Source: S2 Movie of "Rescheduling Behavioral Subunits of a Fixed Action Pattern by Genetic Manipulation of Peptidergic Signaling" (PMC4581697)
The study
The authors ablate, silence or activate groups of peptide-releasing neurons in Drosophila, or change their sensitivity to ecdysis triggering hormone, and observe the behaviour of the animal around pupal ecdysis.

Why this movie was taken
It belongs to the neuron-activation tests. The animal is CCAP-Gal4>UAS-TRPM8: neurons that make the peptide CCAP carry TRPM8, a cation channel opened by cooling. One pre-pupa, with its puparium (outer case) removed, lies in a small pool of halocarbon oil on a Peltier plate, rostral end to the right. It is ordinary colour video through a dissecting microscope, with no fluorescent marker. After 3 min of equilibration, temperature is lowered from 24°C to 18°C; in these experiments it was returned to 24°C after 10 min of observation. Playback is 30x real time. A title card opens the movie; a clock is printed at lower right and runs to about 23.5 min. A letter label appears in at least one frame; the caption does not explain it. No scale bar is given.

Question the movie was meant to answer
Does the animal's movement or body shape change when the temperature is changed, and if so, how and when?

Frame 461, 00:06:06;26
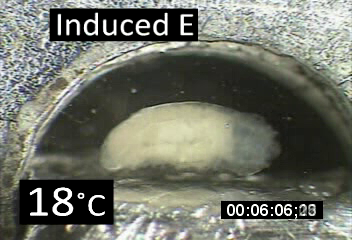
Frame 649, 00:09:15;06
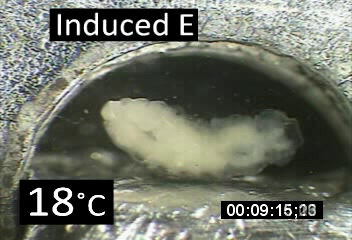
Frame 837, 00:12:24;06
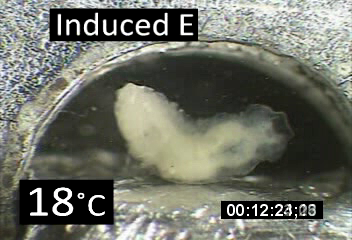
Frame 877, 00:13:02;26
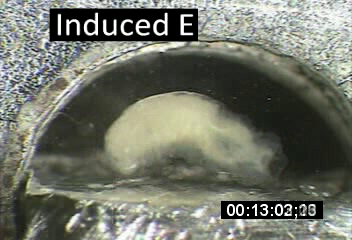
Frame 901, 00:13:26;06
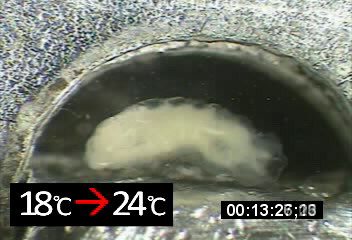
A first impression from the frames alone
Cold and late swings differ about twofold in period but may keep the same head-ward phase lag. The notes give a cycle of about 100 s with a mid-body-to-anterior lag of about 12 s at 18°C. Under "E" at 24°C they give about 50-60 s and 7-8 s. The lag is then about one eighth of the cycle in both phases. The period change would correspond to a Q10 of roughly 3, which is my estimate from few strokes. Other invertebrate rhythm generators are known to hold phase while period changes with temperature. This suggests that the CCAP-driven and later natural swings use one temperature-scaled swing circuit, and that CCAP drive selects the program without setting its speed. The "Pre-E" strokes break the relation, since both regions turn nearly together. Only a handful of cycles in one animal support this.

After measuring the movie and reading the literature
Slower ecdysis swings also travel more slowly
In two films of moulting fly pupae, slow swings in the cold carried the bend toward the head more slowly than later fast swings in the warm, roughly in step with the longer cycle, but individual strokes varied too much to prove that the wave keeps one fixed shape.

The period change is clear; the constant lag is only suggested. I traced the midline in S2 and followed local bending from tail to head. At 18°C, with CCAP neurons driven, six of six cycle intervals are 99-109 s. Under the label E at 24°C the cycle is about 45-56 s, from about two cycles, close to the 45.7 s published for natural ecdysis.

The bend travels head-ward in eight of eight cold half-strokes and three of four E half-strokes. The exception is the opening up-bend of E, where the front leads by about 10 s (shape). For the strokes after the opening one, the mean lag is 13.6 s in the cold and 8.0 s in the warm, and over seven pairs of positions the ratio is 1.7-2.1, against a period ratio of 2.1. That is what a constant phase would give. But cold lags run from 5 to 20 s, they do not follow the duration of the stroke (r = 0.19), and with every stroke included the ratio is 4.0 with an interval of 1.3-5.6. The opening strokes were set aside after seeing the data, so I give constancy no better than 40%.

A second animal, CAMB>TRPM8 in S3, repeats the direction: seven of seven cold and five of five warm half-strokes are head-ward, with mean lags of 15.3 and 3.2 s for cycles of about 105 and 30 s. Its warm lags are about one 3 s sample.

The cause of the period change is in the source paper. In Fig 6C, control swings fall from about 2.8 to 1.4 per minute on cooling, and CCAP-driven swings at 18°C match them. Full CCAP drive therefore starts swings at the natural tempo for that temperature. CAMB drive gives half the control frequency, so speed is not independent of drive in general. Whether cold, stage or cooler oil lengthens the lag is untested, and a single shared circuit is inference.

Pre-E strokes are not simply simultaneous: four of ten run backward, most plainly two down-bends near frames 1147 and 1282. Backward contractions belong to the known post-ecdysis repertoire, so a mixture of programs is possible (inference).

Delay scaling with period is known from Drosophila larval crawling (PMC4637366) and, across temperature, from the crab pyloric rhythm (PMC2930868). I found no measurement of it for ecdysis. This is a modest, unproven new case of a familiar rule. Natural ecdysis filmed at 18°C in several animals is the test most needed.

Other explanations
1. Fixed lag in seconds, only the period changing. For: overlap of cold and E lags, p = 0.085 for 0.3-0.6 and 0.14 for 0.25-0.5 in S2 without opening strokes, r = 0.19 within the cold bout. Against: ratio interval excludes 1 in 6 of 7 position pairs in S2 and in 6 of 7 in S3. About 15%.

2. Lag shortens for a reason other than period, such as stage: the first cold strokes coincide with head eversion and E is a second bout. For: swings are known to slow after head eversion (PMC8331185); lag changed more than period in S3 (4.8 against 3.5) and in S2 with all strokes (4.0 against 2.1). Against: regular S2 strokes give ratios of 1.7-2.1, near 2.1. About 25% as a substantial contributor.

3. CCAP drive itself slows the rhythm. Against for S2: Fig 6C, induced equals natural at 18°C. For CAMB drive it is true. About 5% for S2.

4. Passive mechanics: colder, thicker oil and slower muscle. No movie excludes it. About 15% as a substantial part.

5. Measurement artefact. Against in S2: two thresholds and seven position pairs agree. Serious for S3 warm lags.

These overlap and do not sum to one.

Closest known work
Nearest: PMC4637366 (opened). In Drosophila larvae, intersegmental delay scales linearly with cycle period in crawling and in isolated nerve cords, and it lists the same in caterpillars, leeches, lampreys and others. Same principle and species; differs in stage and behaviour, with no temperature or CCAP manipulation. What is left as new is only that ecdysis swings show the same tendency, in two animals.

PMC4581697 (source, opened): same movies; swing frequency only.

PMC2930868 (opened): crab pyloric rhythm, frequency Q10 about 2.3, phase nearly temperature-invariant. Same idea for temperature; different animal and circuit.

PMC8716061 (opened): midline time-space diagrams of pupal ecdysis; natural swing cycle 45.7 s, close to the 45-56 s here; no temperature or phase-lag result in the passages found.

PMC8331185 (opened): head-ward muscle wave in each Swing, slowing after head eversion; no temperature test found.

PMC11479588 and PMC6590986 (abstracts only): phase constancy in the pyloric network.

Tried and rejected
First segmentation misplaced the midline at frames 1207-1217 and 1386-1400; replaced and checked by overlay. My first lag comparison left out the opening stroke of each S2 bout and, in S3, the opening E stroke and two cold strokes with correlation below 0.9; a check puts them all back, and constancy then no longer holds as a point estimate (S2 ratio 4.0 against period ratio 2.1). Fourier phase gives cold 0.10-0.19 and E 0.14-0.17, but 0.02 in the first E cycle (threshold 120). Mann-Whitney for S2 gave p = 0.17 (0.3-0.6) and 0.02 (0.4-0.6). Position pair 0.45-0.65 was unreliable in E at threshold 110. First S3 mask included the substrate and was redone. Searches on temperature and ecdysis rhythm found no phase measurement.

